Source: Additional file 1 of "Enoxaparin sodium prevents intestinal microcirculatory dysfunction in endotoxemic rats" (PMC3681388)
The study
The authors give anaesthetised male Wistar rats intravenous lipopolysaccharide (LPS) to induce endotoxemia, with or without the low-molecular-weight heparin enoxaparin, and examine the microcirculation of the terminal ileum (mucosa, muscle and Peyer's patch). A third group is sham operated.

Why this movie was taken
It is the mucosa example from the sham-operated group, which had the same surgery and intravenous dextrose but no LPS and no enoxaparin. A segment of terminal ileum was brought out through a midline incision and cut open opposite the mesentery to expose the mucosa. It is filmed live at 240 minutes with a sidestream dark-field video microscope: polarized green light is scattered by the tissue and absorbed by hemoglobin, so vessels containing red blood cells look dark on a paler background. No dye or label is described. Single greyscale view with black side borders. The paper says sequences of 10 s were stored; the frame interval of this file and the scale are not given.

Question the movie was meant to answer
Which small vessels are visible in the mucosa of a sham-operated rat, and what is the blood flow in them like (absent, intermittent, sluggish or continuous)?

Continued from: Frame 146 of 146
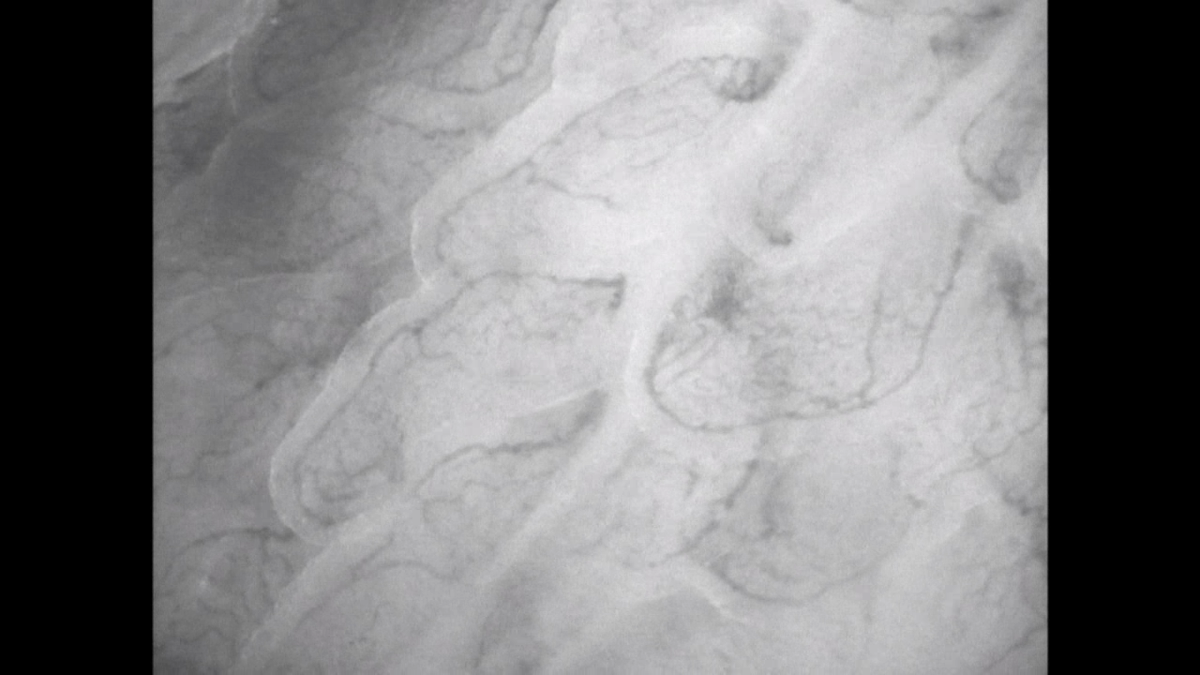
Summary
The sham rat's ileal villi are perfused. Their lamina propria vessels, seen by haemoglobin absorption, lie beneath pale bands that are probably epithelium seen edge-on. Once the tissue's own movement is removed, plasma gaps and red-cell trains can be followed along several vessels from frames 1 to 146.

In the rounded villus, gaps come down a vessel crossing its face (frames 27, 59 and 86–88), divide at the margin and run both ways, slowing as they go; capillaries then carry blood to a dark patch. This is the order feeding arteriole, marginal vessels, capillary mesh, collecting venule, as described in adult rat villi (PMC11476829). The left-hand villus is fed through its hooked branch in the same way (frames 53, 60, 96–98 and 134–135).

Filling is uneven. The left-hand villus's tip vessels held fewer red cells from about frame 36 to 90, and slow gaps crossed the lower tail of the villus below the rounded one (about frames 90–100 and from 112).

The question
The visible vessels are feeding arterioles, marginal vessels along the villus crests, a fine capillary mesh across the faces, tortuous tufts near some edges, and a probable collecting venule. Arterioles and venules are told apart here by flow direction, not by contrast.

Flow is continuous in the vessels that can be followed: each keeps one direction throughout, with no visible stop or reversal. Relative speed falls from the feeder (about 45 units per frame) to the margin (about 14–25, then 5–8 near its ends) and the capillaries (about 2–8). The villus below is slower, about 1–4, so it could be called sluggish, although no scale is available to give a true velocity. Uniformly dark vessels and the dim villi at the edges remain unclassified.

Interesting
First, the left-hand villus lost about a quarter of its marginal contrast and regained it in order along the direction of flow, while its epithelial border stayed sharp. This was probably uneven sharing of red cells at an upstream branch, so a villus can be short of red cells without its flow stopping. Confidence is good for the sequence and lower for the cause. Separately labelled red cells and plasma would test it.

Second, the mucosa has two rhythms: a slide and snap-back every 19–20 frames (peaks near 12, 32, 51, 71, 91, 110 and 131), and a smaller jerk every 4.2 frames. Their ratio, about 4.7, would suit breathing and heartbeat, though a gut rhythm is not excluded for the slow one. If the file lasts 10 s, the fast rhythm is about 208 per minute, below the 255–276 reported for rats under ketamine-xylazine and about 354–416 under pentobarbital or urethane (PMC4244183). If it is a heartbeat, the file may instead last about 6 s, as at 25 frames per second. Recording the electrocardiogram and ventilation with the video would settle this.

Third, neighbouring villi differ several-fold in speed. They may be supplied by arterioles of different tone, or the villus below may be compressed by the one lying over it. Measuring feeder diameters, and repeating the view after lifting the overlapping villus, would separate these.

